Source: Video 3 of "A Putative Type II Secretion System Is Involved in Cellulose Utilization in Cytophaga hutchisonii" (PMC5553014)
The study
The authors disrupt individual genes of a putative type II secretion system in Cytophaga hutchinsonii, a cellulose-degrading soil bacterium known for gliding over surfaces, and compare mutants with wild type for growth, enzyme activity, surface proteins, adhesion and movement.

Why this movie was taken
It is one of four matching movies (wild type and three mutants) of individual cells. Here the cells lack chu_3198, predicted to encode the major pseudopilin (T2S-G). Glucose-grown cells were diluted in MMC buffer to about 10^6 cells/ml, put on a glass slide, overlaid with 1% methylcellulose to reduce random Brownian motion, and left 1 h at room temperature. Single panel, inverted phase contrast, no fluorescent marker; cells appear dark on grey. Images were taken every 1 s; the file has 61 frames. The authors' export plays at 7 frames/s. No scale bar or clock.

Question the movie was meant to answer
Do individual cells of this mutant move, and if so, how?

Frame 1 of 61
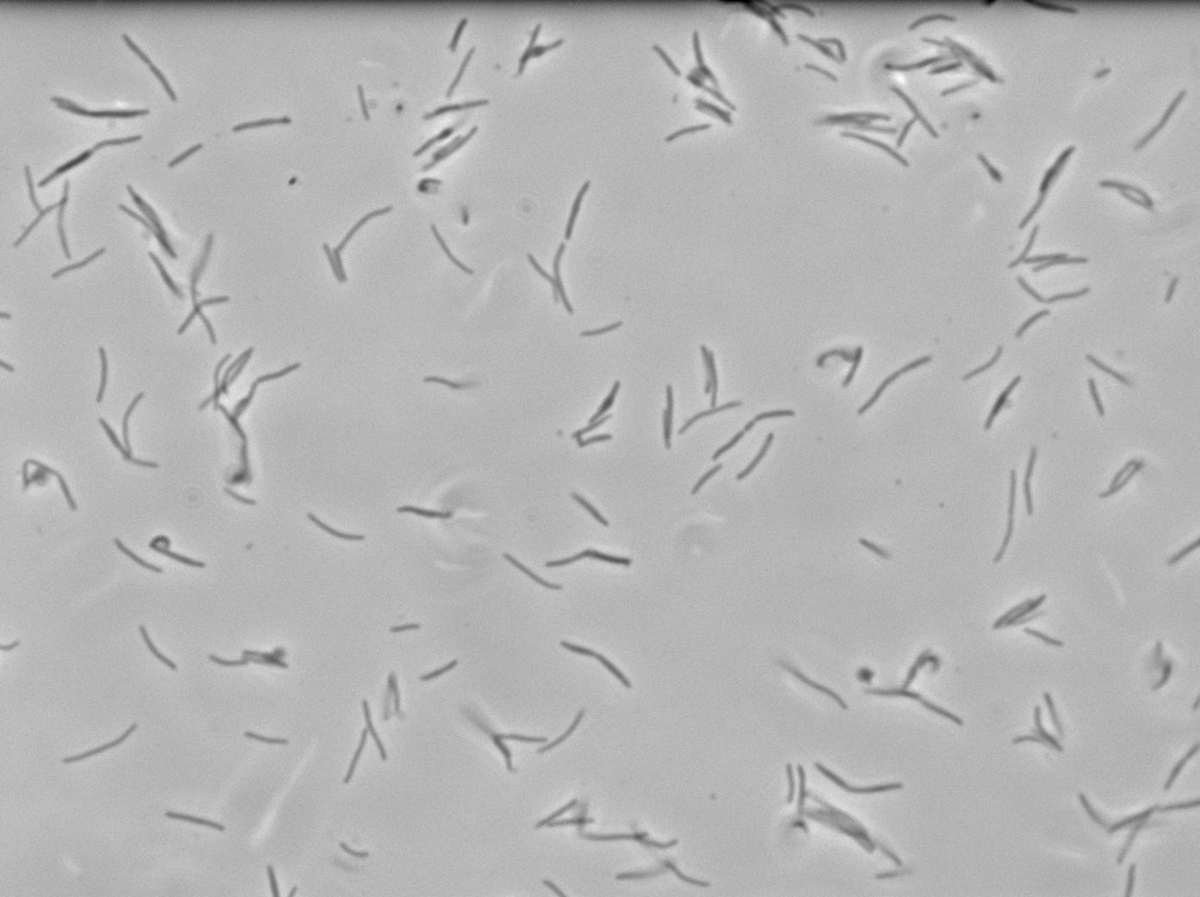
These slender, flexible rods are *Cytophaga hutchinsonii*, probably the mutant lacking chu_3198. The species has no flagella and moves by gliding along surfaces. In related Bacteroidetes, a motor powered by the proton gradient across the inner membrane drives adhesins along the cell surface; where these grip the substrate, the cell body is carried forward. How far this scheme holds for *C. hutchinsonii* is less settled. In better-studied type II systems, the major pseudopilin assembles into a short periplasmic filament that helps push folded proteins out through the outer membrane. Losing it could therefore alter the enzymes and adhesive proteins at the surface without touching the motor itself. The movie tests whether such cells can still attach and glide, under methylcellulose that damps Brownian drift.

After an hour on glass, many cells lie flat and sharply focused, consistent with settling or attachment. Others have a blurred end or are wholly out of focus, so they are probably tilted or above the glass. Gentle bends, hooks and a tight loop show how pliable the cell body is, and many cells touch or cross in small clusters, perhaps through cell-to-cell adhesion. A single frame cannot tell gliding cells from stationary ones; displacement along the long axis in later frames would.

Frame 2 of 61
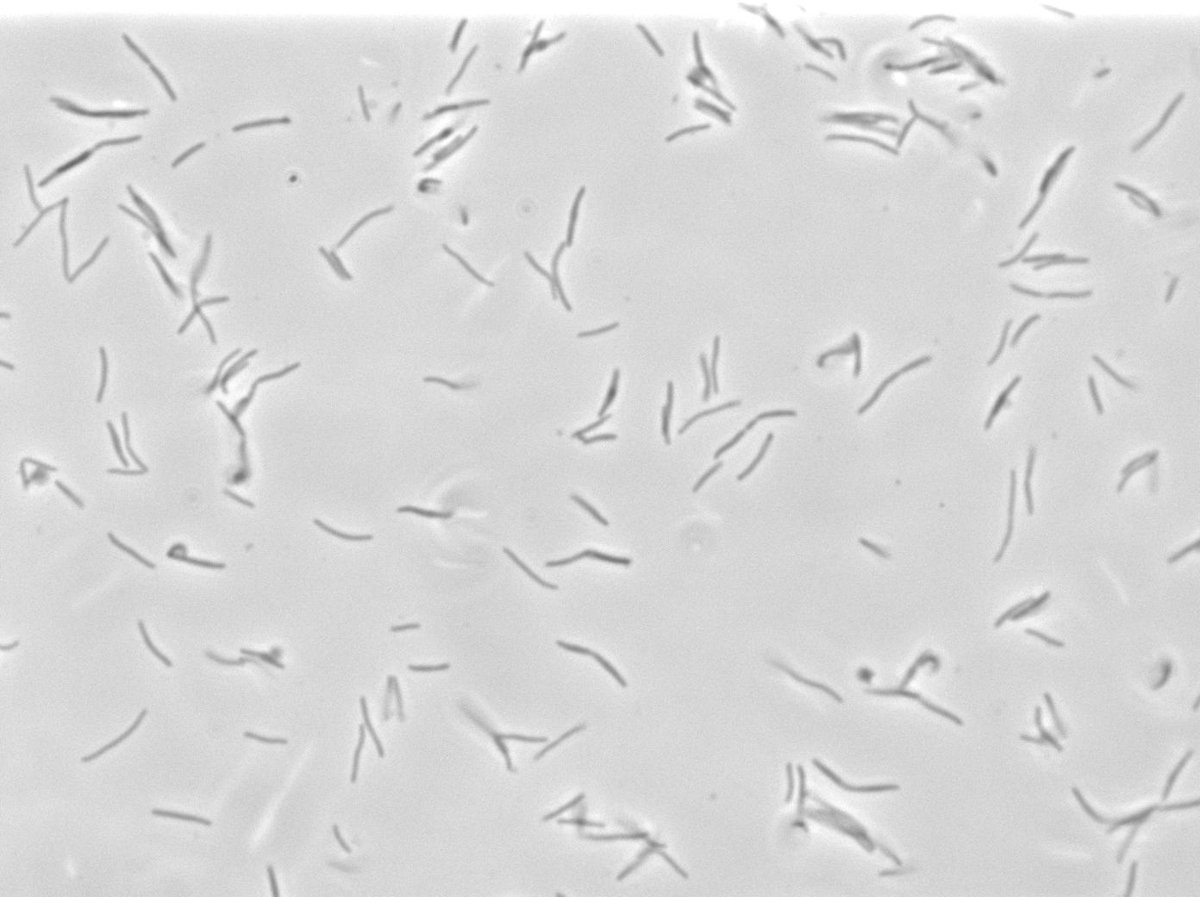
Some of these cells are gliding: within one second, several isolated rods advance along their own long axes, by roughly a tenth to a third of a body length. Neighbours head in different directions, while other rods, including several lying flat and in focus, keep their positions, so bulk flow or stage drift cannot explain the pattern. Axial travel also argues against Brownian motion, which would add sideways jitter. The looped cell moves with its straight end leading and the loop trailing, so a bent body does not prevent translocation.

Other cells reorient instead. A short rod swings while shifting position, and members of small groups change angle or bend where they meet, perhaps pivoting on an adhesive contact or being pushed by a neighbour.

If this is the chu_3198 mutant, the pseudopilin is not strictly required for individual cells to glide. The motionless cells may be firmly held or temporarily inactive; one interval cannot show whether they are impaired.

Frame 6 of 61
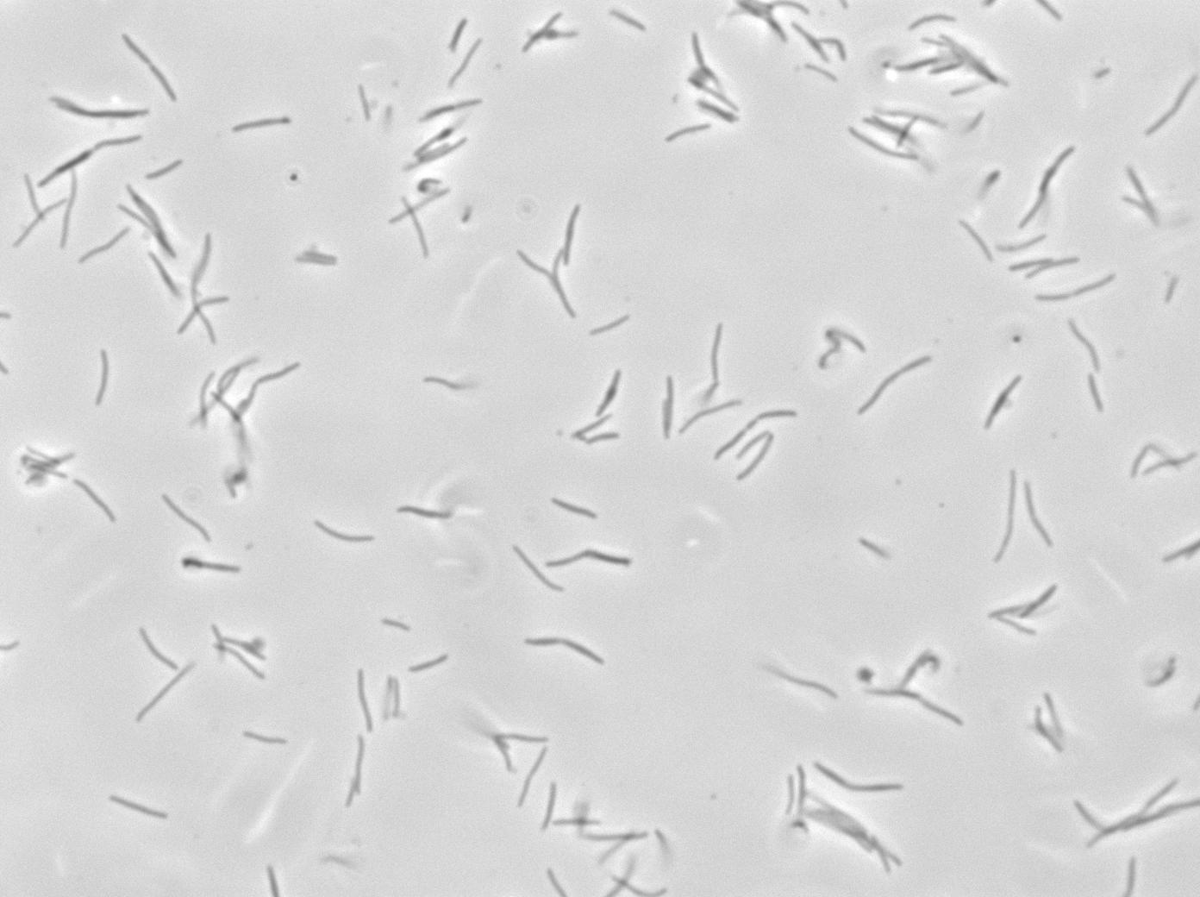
Gliding persists over these four seconds, with individual cells keeping a heading rather than jittering. A rod leaves a three-cell group and covers roughly a body length, while a neighbour passes it in nearly the opposite direction and travels about as far. Opposed courses in the same fluid, beside rods that stay put, point to each cell's own motor acting through its own grip on the glass.

Contacts between cells are transient. The two rods left behind travel together into a nearby looped cluster and join it, along with a short rod that had been pivoting beside it. Elsewhere, a long rod glides off a parallel pair, and the pair swings to a new angle and then holds still, perhaps pivoting on a remaining adhesion.

The looped cell advances briefly, then stops as its loop closes into a compact knob, probably coiled tighter or tipped off the glass. Motility is therefore intermittent in at least this cell, so stillness need not mean a dead motor.

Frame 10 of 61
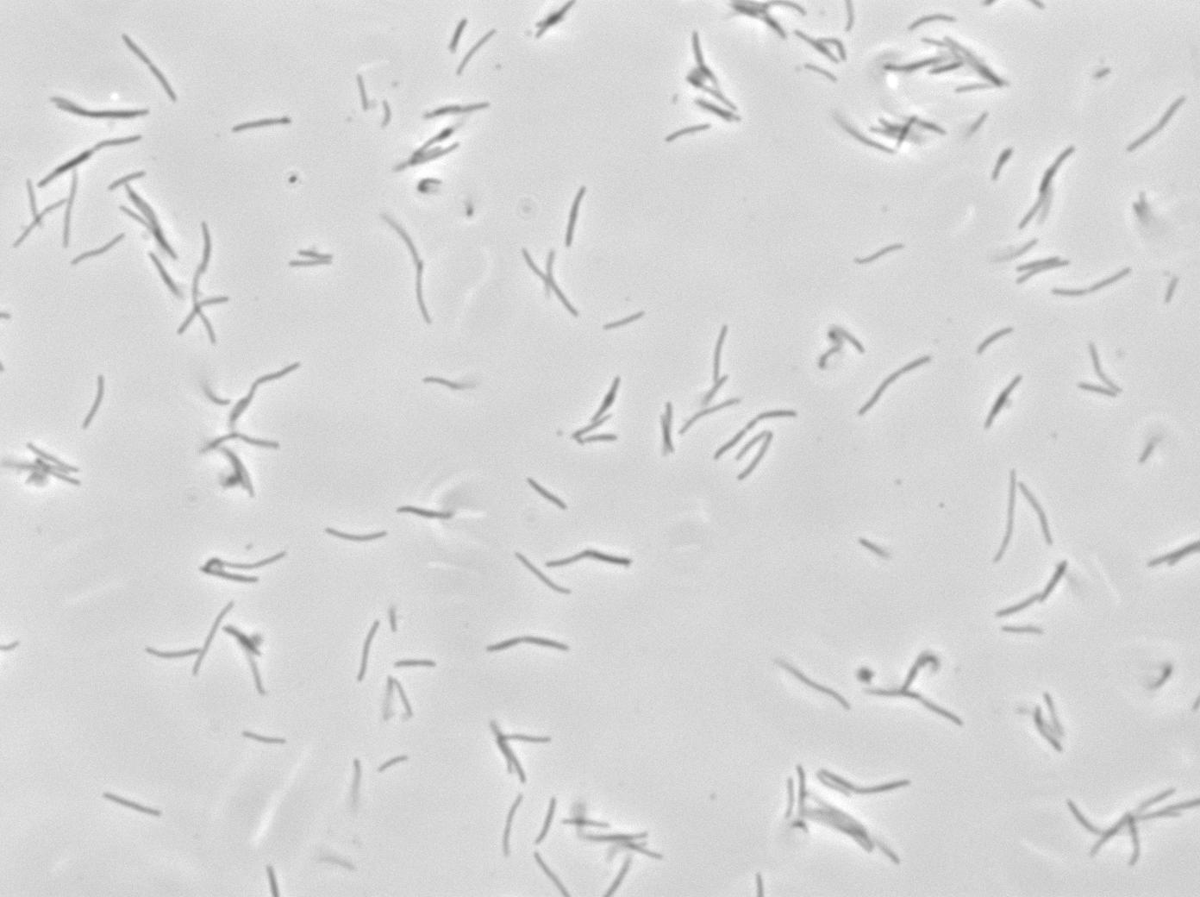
Cell contacts now act as sliding, pivoting joints, and gliding cells change course at them. One rod glides into a neighbour with a coiled end, bends as it passes the coil, and turns to run out beside it with only its rear still touching. The leading part probably keeps its grip on the glass while the flexible body follows.

Elsewhere, two crossed rods slide until they meet near their tips, then one swings round until the pair lies almost end to end. In a small side-by-side pair, the cells slide apart lengthwise, then draw level again. Surface adhesins gripping a neighbour could drive this, though each cell pulling on the glass would look similar. A larger cluster loosens as its members shift, so adhesion there is reversible.

Gliding speeds differ: some isolated rods advance a substantial part of a body length, a curved one creeps forward, and others stay fixed. Differences in attachment or motor activity could explain this.

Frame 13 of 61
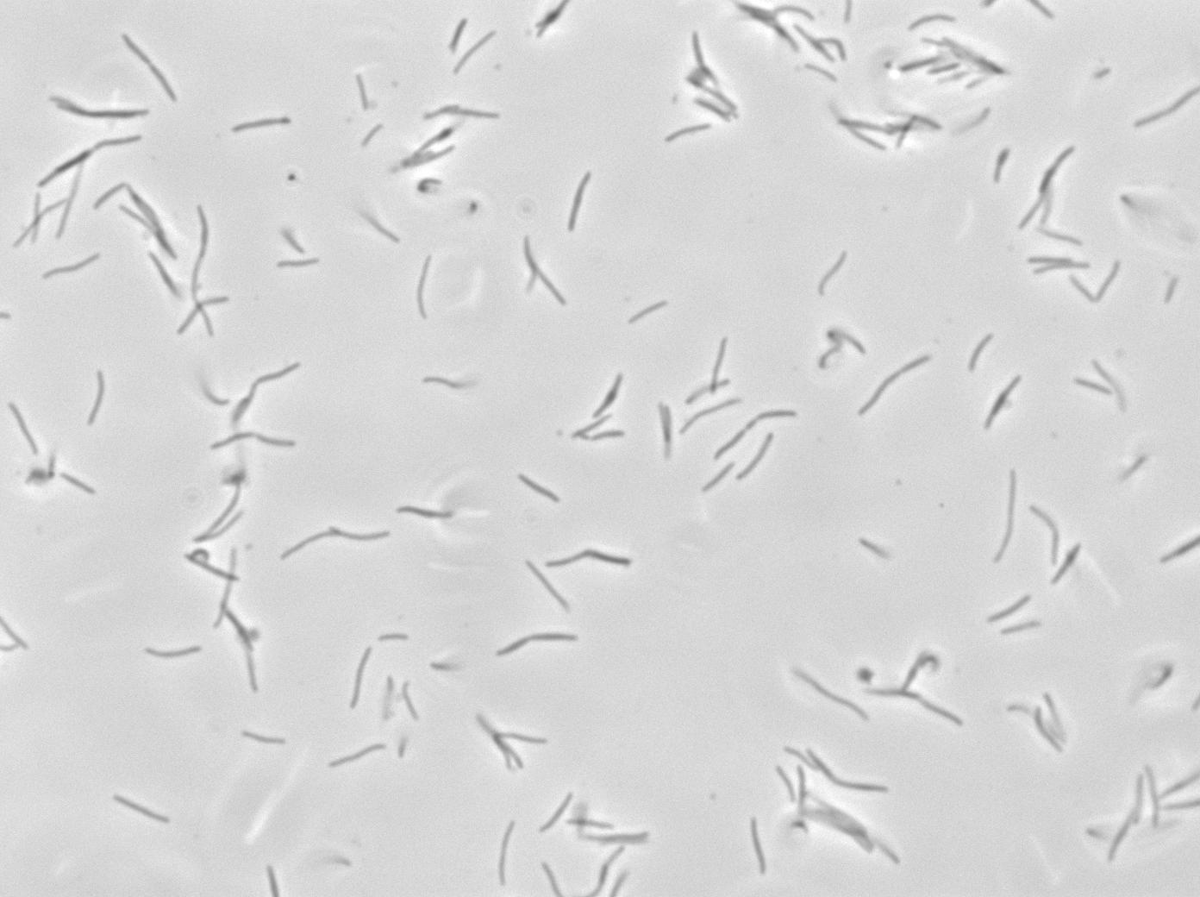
Gliding cells are detaching from one partner and attaching to another within seconds, so the clusters keep exchanging members. The rod that had turned beside the coiled cell breaks its rear contact, advances about a body length and meets a curved neighbour tip to tip; the neighbour barely moves, so the traveller supplies the motion. A second rod glides up to the coiled cell's straight end, crosses it and slows, perhaps held by adhesion. Elsewhere, two rods leave a cluster in opposite directions, and an end-to-end pair parts as one cell withdraws while the other stays put. The forces on the glass evidently outcompete these contacts.

Turning does not require collision: an isolated rod bends its leading end and swings steeply onto a new course without touching a neighbour. Uneven grip along its flexible body could steer it. Many flat rods remain fixed, so activity still varies from cell to cell.

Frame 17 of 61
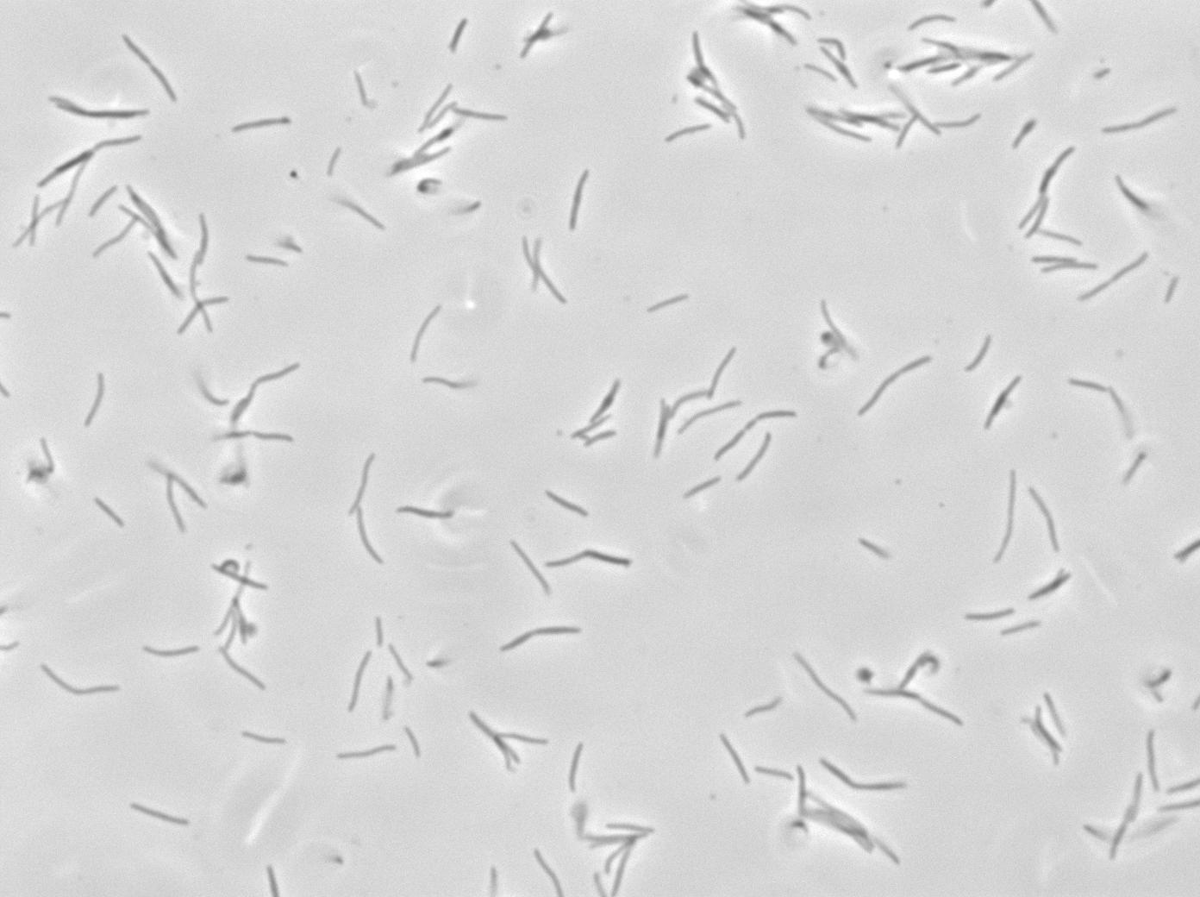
Paired cells stay in contact while the contact point travels along their bodies. In the tip-to-tip pair formed earlier, the traveller slides past the joint until only its opposite end touches. Meanwhile both cells swing, so the pair lies end to end again, roughly perpendicular to its original line. The partner that had barely moved now turns as well. A contact that shifts this way is probably not a fixed bond. In related gliders, adhesins move along the cell surface and could allow this, but each cell pulling on the glass while weakly stuck to the other would look similar.

Near the coiled cell, two side-by-side rods open into a V, cross, and move off together still joined. The coiled cell holds still for two seconds, advances within about one second and stops again, which supports stop-and-go motility. A rod leaving a group at the left edge glides about a body length and bends onto a new heading without a neighbour. Other flat rods and the Y-shaped group hold position.

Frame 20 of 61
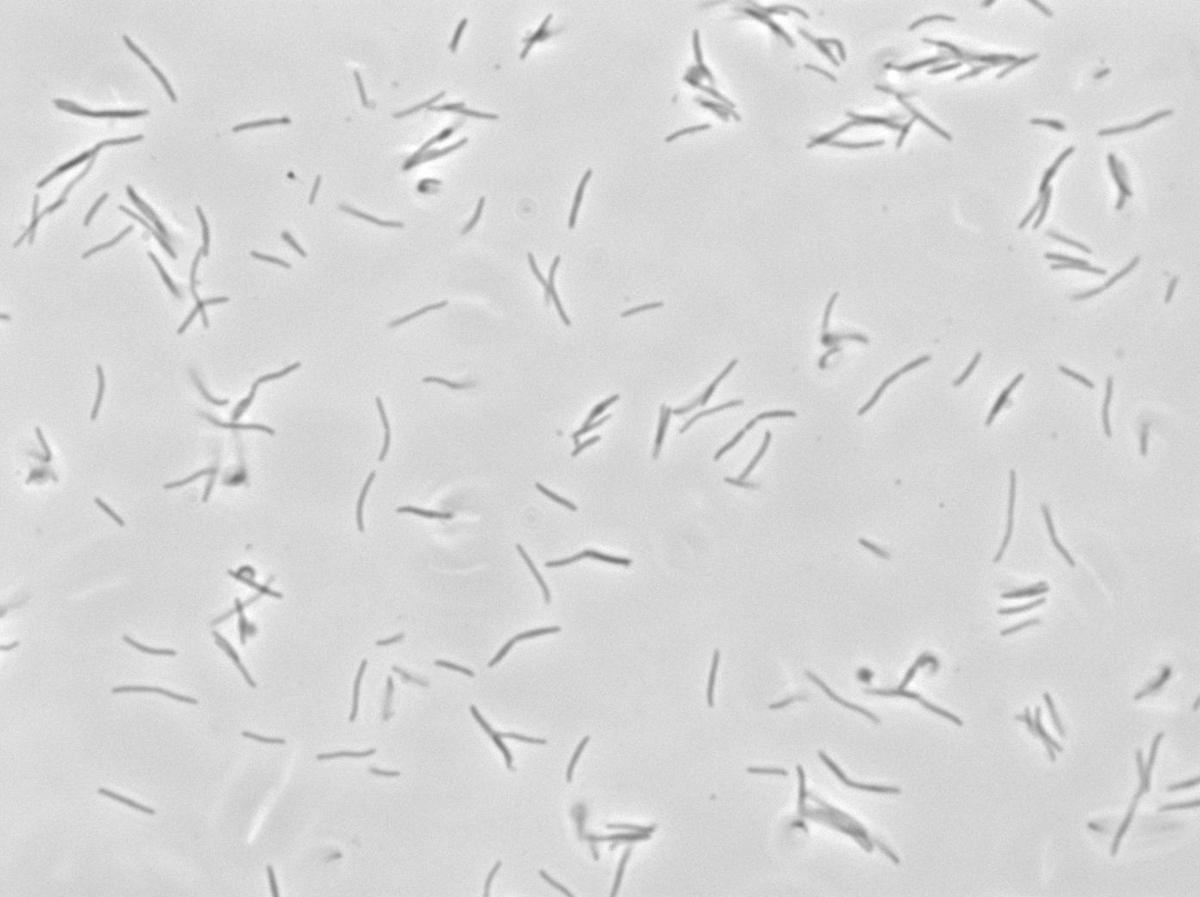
Gliding cells separate contacts by travelling at different speeds, even in the same direction. An end-to-end pair bends into an S, then parts: the front cell has advanced about a body length, its follower about half that. Each therefore probably pulls on the glass for itself, and the contact yields.

Cells also come down from a tilted posture. In another end-to-end pair, one rod's blurred far end drops into focus as it slides past its partner's tip; they form a Y, then separate. Settling probably lets more of its length grip the surface.

Three neighbouring rods become a parallel stack by sliding, two in opposite directions while the third stays put. One isolated rod pivots while advancing, then backs up within a second, suggesting that a cell may reverse its drive, although a slipping attachment could also let it recoil. Other loners keep a steady pace of about a third to half a body length per second, while several flat rods remain fixed.

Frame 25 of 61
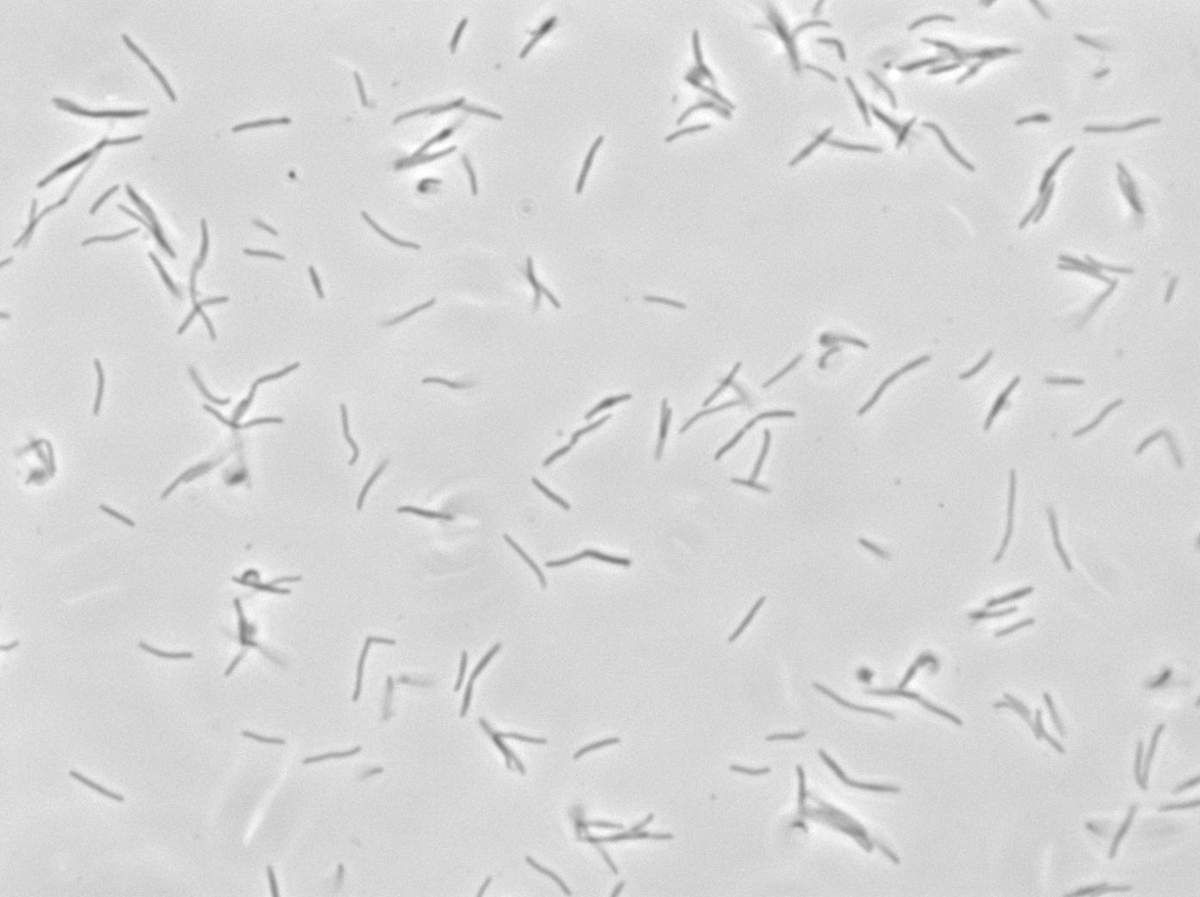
Gliding cells turn back in two ways. One isolated rod bends its leading end over, passes through a hook and then an arch, and comes out heading nearly back the way it came within five seconds, without a neighbour to push against. The body follows the bend, so propulsion probably acts along its length, with the front's grip on the glass setting the course; uneven pull between adhesion sites could produce the same curve.

Other rods back up along their own axis without turning round. A solitary straight rod near the lower left advances about a third of a body length, slides back about a quarter, then advances again, all within four seconds; near the right side another advances, backs up a little and only then turns. This supports reversal of the drive itself, although a slipping attachment that recoils would look similar.

Groups gain members and lose visitors. A rod brings its tip up to the raised end of the knotted group near the bottom, backs off and swings away, while a long isolated rod glides about a body length and joins the coiled cell's cluster. Three clumped rods slide out into a chain. Several flat, focused cells still stay put.

